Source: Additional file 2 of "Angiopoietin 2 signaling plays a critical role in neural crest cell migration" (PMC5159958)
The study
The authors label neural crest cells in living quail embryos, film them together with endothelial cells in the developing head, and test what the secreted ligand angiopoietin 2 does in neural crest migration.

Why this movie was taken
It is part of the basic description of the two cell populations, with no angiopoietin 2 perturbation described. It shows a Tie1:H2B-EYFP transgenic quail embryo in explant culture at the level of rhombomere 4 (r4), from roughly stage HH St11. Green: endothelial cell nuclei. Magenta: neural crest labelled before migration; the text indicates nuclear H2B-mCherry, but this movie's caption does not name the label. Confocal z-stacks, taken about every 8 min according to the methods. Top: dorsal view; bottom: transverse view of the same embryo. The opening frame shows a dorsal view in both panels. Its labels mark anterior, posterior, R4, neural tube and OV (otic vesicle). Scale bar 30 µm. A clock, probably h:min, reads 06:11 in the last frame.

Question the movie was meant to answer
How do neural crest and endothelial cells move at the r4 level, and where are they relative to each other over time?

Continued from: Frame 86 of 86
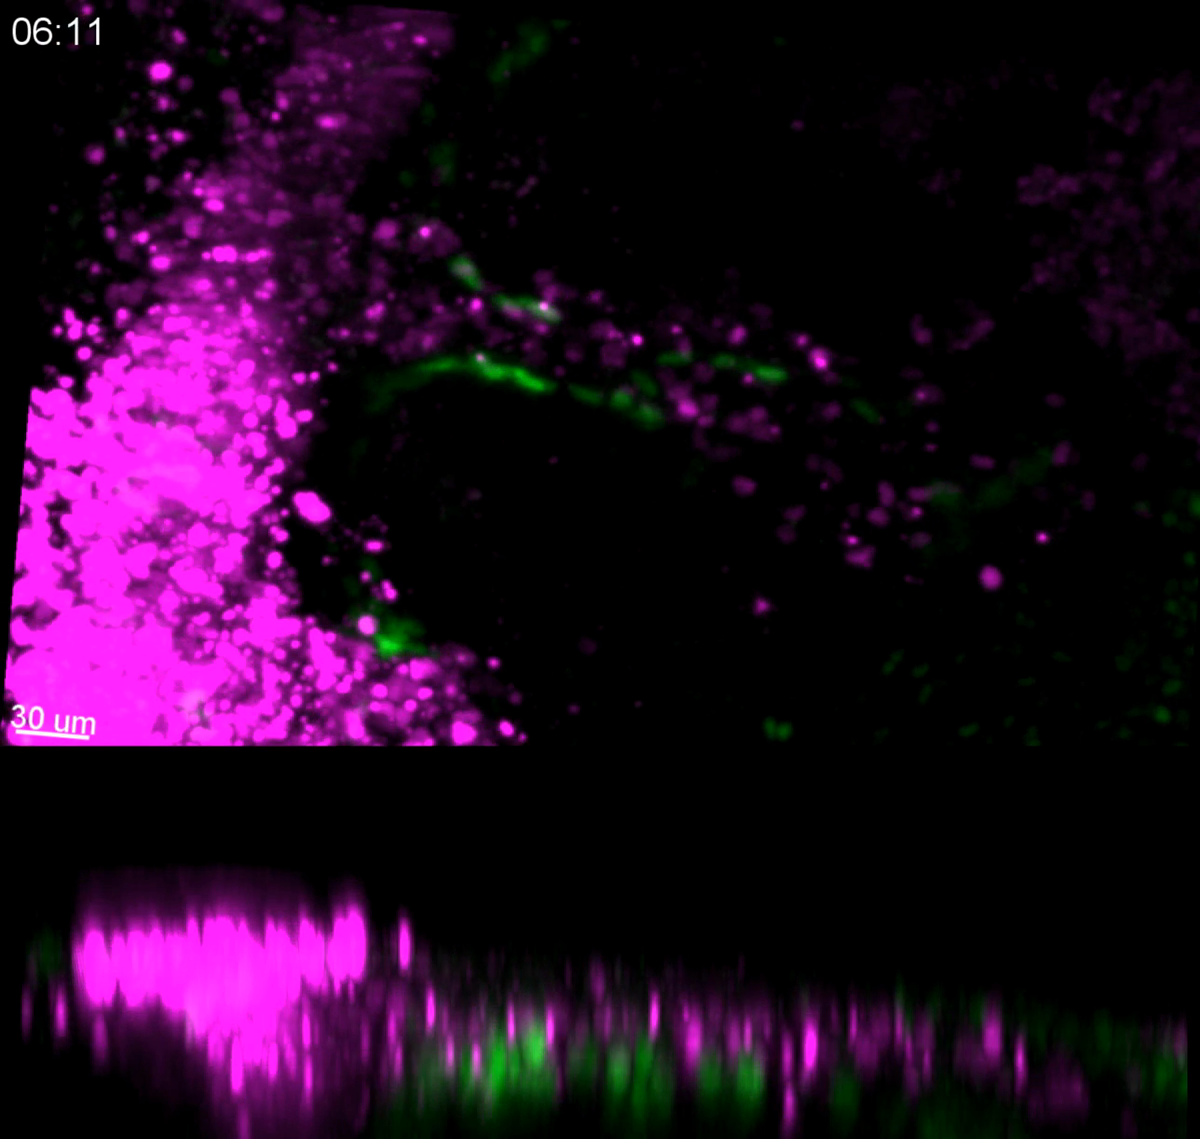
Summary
Around r4, crest cells leave the dorsal neural tube and occupy a lateral corridor anterior to the otic vesicle, while endothelial cells build vessels in the same mesenchyme. At 00:00 crest already extends far laterally, mostly dorsal to the main endothelial clusters, and its stream crosses an endothelial row beside the tube.

By 00:42 crest cells advance outward while the endothelial clusters stay almost in place. By 01:31 one crest cell has passed the row, and a first endothelial nucleus has moved nearly 50 µm medially through the stream. Others follow in single file; by 02:48 they approach the row and by about 03:16 they begin to merge with it. The main cluster then extends as a thin cord along the stream's posterior edge: slowly to 03:44, about 35 µm by 04:05, and beside the row by about 05:01. From then to 06:11 a small group and a second file, from farther lateral, advance medially within the stream. Crest cells keep moving individually, but net outward progress, roughly 7–11 µm/h in the lateral stream up to about 02:00, fades to almost nothing by 03:30. A neural-tube cue such as VEGF could draw the endothelium, but this was not tested.

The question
Partly answered. Crest cells move mainly outward from the neural tube, irregularly and with late stalls, while endothelial cells move medially in strands, so the two populations pass in opposite directions. Crest occupied the corridor first; endothelial cells then cross through it from about 00:42, and a larger cord later runs along its posterior edge. The perineural endothelial row, however, was already present. Crest lies mostly dorsal, with substantial overlap in depth.

Frames 1 and 33 show the starting arrangement, 39–46 the crest advance and the first medial endothelial migration, 57–65 the first file joining the row, 65–76 the cord, and 84–86 the later intermingling. Contact, lumens and exact depth remain unresolved because nuclei are superimposed, axially blurred and affected by shifting imaged depth, a few abrupt shifts of the whole field, and drift.

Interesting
1. The cord's front accelerates while its rear lags, thinning it to a file with gaps (02:48–04:05). This suggests leader-driven, sprout-like migration. Confidence is high for the stretching, low for a specialised leader. Membrane-labelled endothelium and laser ablation of the front cell would test it.

2. The cord follows the border between crest and the crest-poor otic region (03:44–06:11), whereas the first file went straight through the crest. The authors' wider r3–r7 movie shows a similar file on this border and another between the otic vesicle and the r6 stream. Crest may guide the cord, or both may respect inhibitory cues near the otic vesicle. Confidence is high for the alignment, low for the cause. Ablating r4 crest or removing the otic vesicle would separate these possibilities.

3. Lateral crest slows from about 02:10 and shifts medially on average, by about 3–9 µm/h, from about 03:40, as endothelial strands advance. Endothelial contact might slow crest, or crest may be settling, but the distant patch also moves medially, faster still late on, while the neural tube stays put, so tissue retraction explains at least part of the shift. Confidence is high for the slowing, low for the cause. Tracking against an unlabelled-tissue reference, with VEGF signalling blocked to limit endothelial entry, would test this.

